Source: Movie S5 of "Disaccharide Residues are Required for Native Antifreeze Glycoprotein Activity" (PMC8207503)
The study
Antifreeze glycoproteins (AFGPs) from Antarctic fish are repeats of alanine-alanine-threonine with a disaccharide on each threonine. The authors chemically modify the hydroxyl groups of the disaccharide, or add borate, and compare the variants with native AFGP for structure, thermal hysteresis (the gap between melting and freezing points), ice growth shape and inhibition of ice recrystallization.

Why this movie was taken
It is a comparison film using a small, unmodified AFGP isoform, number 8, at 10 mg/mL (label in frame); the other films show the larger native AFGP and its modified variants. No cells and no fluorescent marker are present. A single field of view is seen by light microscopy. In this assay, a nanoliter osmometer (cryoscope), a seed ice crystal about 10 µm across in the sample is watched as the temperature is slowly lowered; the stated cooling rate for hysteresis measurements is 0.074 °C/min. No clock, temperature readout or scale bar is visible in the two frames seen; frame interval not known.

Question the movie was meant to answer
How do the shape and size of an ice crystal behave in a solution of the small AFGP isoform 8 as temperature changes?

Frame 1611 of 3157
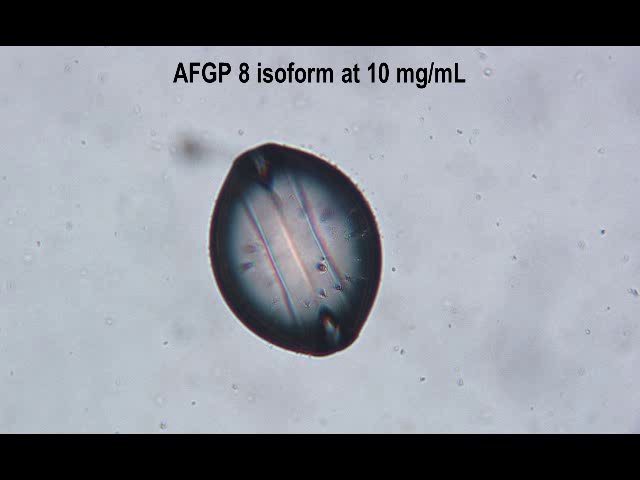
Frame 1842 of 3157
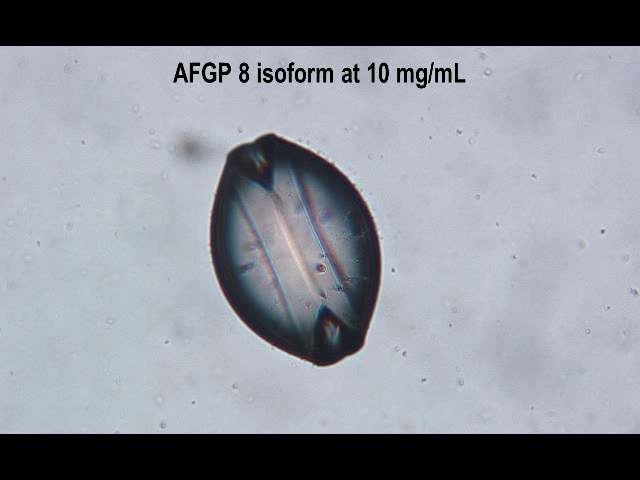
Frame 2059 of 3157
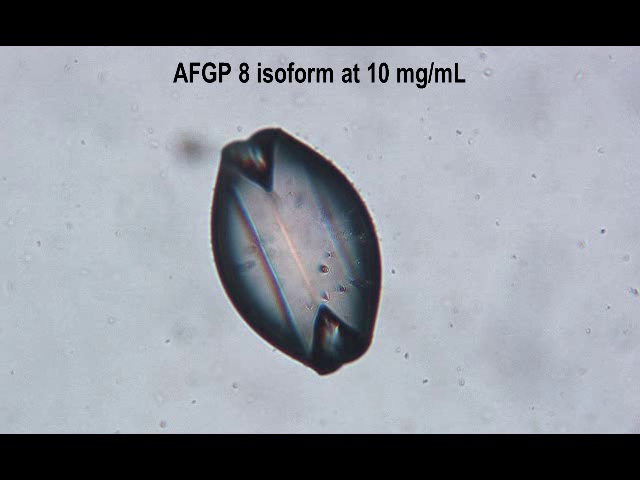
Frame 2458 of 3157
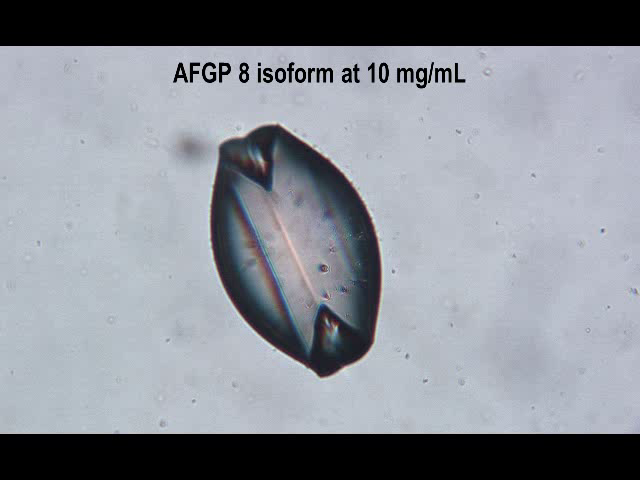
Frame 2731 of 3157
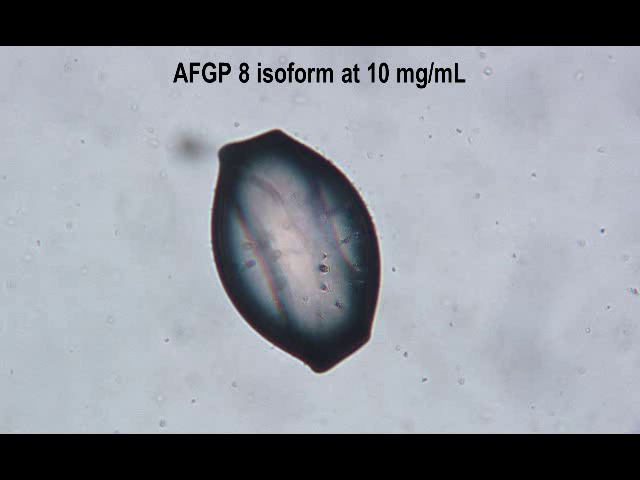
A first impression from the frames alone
The end wedges mirror each other by a half-turn, are joined by the central ridge, and are lost with it. Seen: by about 1981 to 2611 the two wedges are related by an approximate half-turn, each with one steep and one more slanting side. The bright ridge runs nearly from one wedge apex to the other. The ridge narrows from a broad band to a thin line as the wedges grow, then broadens and fades around 2701 as one wedge has gone and the other is shrinking. By my rough contact-sheet estimate the wedge sides lie about 24 to 36 degrees from the ridge. Known: the pyramidal {10-11} faces of ice lie about 28 degrees from the c-axis. Inference: the wedges may be faceted basal pits and the ridge a prism edge or the line joining the pits, so crystal orientation would set the notch geometry. The notes describe each feature but not this shared geometry. Refraction by a symmetric lemon-shaped droplet could also create mirrored dark wedges and a focused central line.

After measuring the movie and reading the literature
Notches at ice crystal ends vanish abruptly
An ice crystal that has outgrown a small fish antifreeze develops a matching dark notch at each end, and on warming each notch disappears within a few frames while the ice outline hardly changes, which suggests hollows holding a second fluid that suddenly refill.

When the small antifreeze glycoprotein AFGP 8 no longer holds an ice seed in check, the seed lengthens into a spear that spans the drop and then widens. The first reader saw two dark wedges at the spear's ends, related by a half-turn, joined by a bright line and lost with it, and suggested faceted pits.

What failed first. The half-turn is not the better symmetry in this film: a mirror across the column's middle matches the two ends better in 5 of 5 frames (0.91-0.95 against 0.83-0.91). Line fits agree on full edges, but the bottom walls are curved, and their outer halves do not decide. In AFGP-ipp the half-turn wins in 3 of 3 frames. A crystal axis lying flat in one film and tilted in the other would explain this, but that is inference from one crystal of each. The bright line is also separate: it appears before the notches can be seen in 2 of 2 films and widens from 5 to 14 pixels while both wedges remain. It is probably focused light.

What holds. The wedges are real. Their full angles match, 60.4±1.2° and 60.1±1.0° over 19 frames, after a 5% stretch correction. Their tips stay within about 2.5 pixels while the long axis grows from 247 to 256. The half-angles, 27-33°, bracket the ice {10-11} pyramid, but another plane fits as well, one pair of walls curves, constancy could not be tested earlier, and ipp notches are wider (75-90°) and cusped. The facet reading fits 1 of 2 measured crystals, and I give it about 25%.

The most telling event is the loss. On warming, the top wedge goes between frames 2695 and 2701 and the bottom between 2713 and 2719, each within 6 frames. The end indentation fills while the rest of the outline barely changes. Slow melting of facets or a lens effect of the whole drop would not readily do that. A recess holding oil, suddenly refilled by meltwater, would. The legends confirm oil around the drop, but the fluid in the notch was not identified, and only one film shows melting.

Paired notches are clear in 2 of 5 films (AFGP 8, ipp), unclear in car and not seen in the two spicule-forming films. The paper describes only tip and then sideways growth; Figures 4-6 do not show the crystal. A review reports edge-first basal growth with small AFGPs and basal pits with larger ones. This is best called a new case of a known kind.

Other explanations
1. Faceted basal pits that melt shut (about 15% for the loss; facets themselves 25%). For: the straight top wall and matching 60° angles. Against: loss within 6 frames with little outline change, curved bottom walls, wider cusped ipp notches. 2. Pure lensing by a lemon-shaped drop (about 10% for wedges, favoured for the ridge). For: mirrored features and a shape-dependent ridge. Against: the wedges vanish abruptly, one end at a time, while the lemon outline stays nearly the same; the tips stay fixed as the drop lengthens. 3. Walls set by a meniscus or diffusion, not crystal planes (about 60%, compatible with the best explanation). For: cusps in ipp, curved bottom walls, abrupt loss. Against: straight top walls and equal full angles. 4. Gap between separate spicules (about 5%): against, one clear body here, unlike native AFGP and AFGP-ald. 5. Focus change or splice (under 5%): background sharpness flat, and the two wedges go at different times. On symmetry: a c-axis in the image plane allows a mirror (this film) and a tilted one only a half-turn (ipp), so both could be single crystals; this is inference from one crystal of each.

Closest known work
Nearest opened: PMC5274654 (review). It says Raymond et al. 1989 found ice growing preferentially around the c-axis and basal-plane edges with small AFGPs and hexagonal basal pits with larger ones, and that Knight and DeVries 1994 found small AFGPs on (10-11) at high concentration. Same: edge-first basal growth, basal pits, a pyramidal plane. Note the difference: pits are tied there to larger AFGPs, edge growth to small ones. Left as new: paired notches side-on in a drop, and their abrupt loss on warming. The 1989 original was not available. Also opened: PMC3481565 (growth and melting of AFGP ice, no end pits in passages read), PMC7175324 (AFGP on prism planes), PMC4233703 (uncovered basal plane), PMC3510999 and PMC3721219 (nothing relevant found).

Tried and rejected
Half-turn as the better symmetry here: against, 5 of 5 frames, though it holds in ipp. Mirror as a general rule: rejected by ipp. Ridge and wedges as one structure: rejected by timing. Fixed angle across films: rejected by ipp. Constant angle throughout growth: untestable early. Refocus or splice: rejected. Could not be run: index-matched oil, polarised light, end-on view, fluid identity. Line fits after 2581 are unreliable.

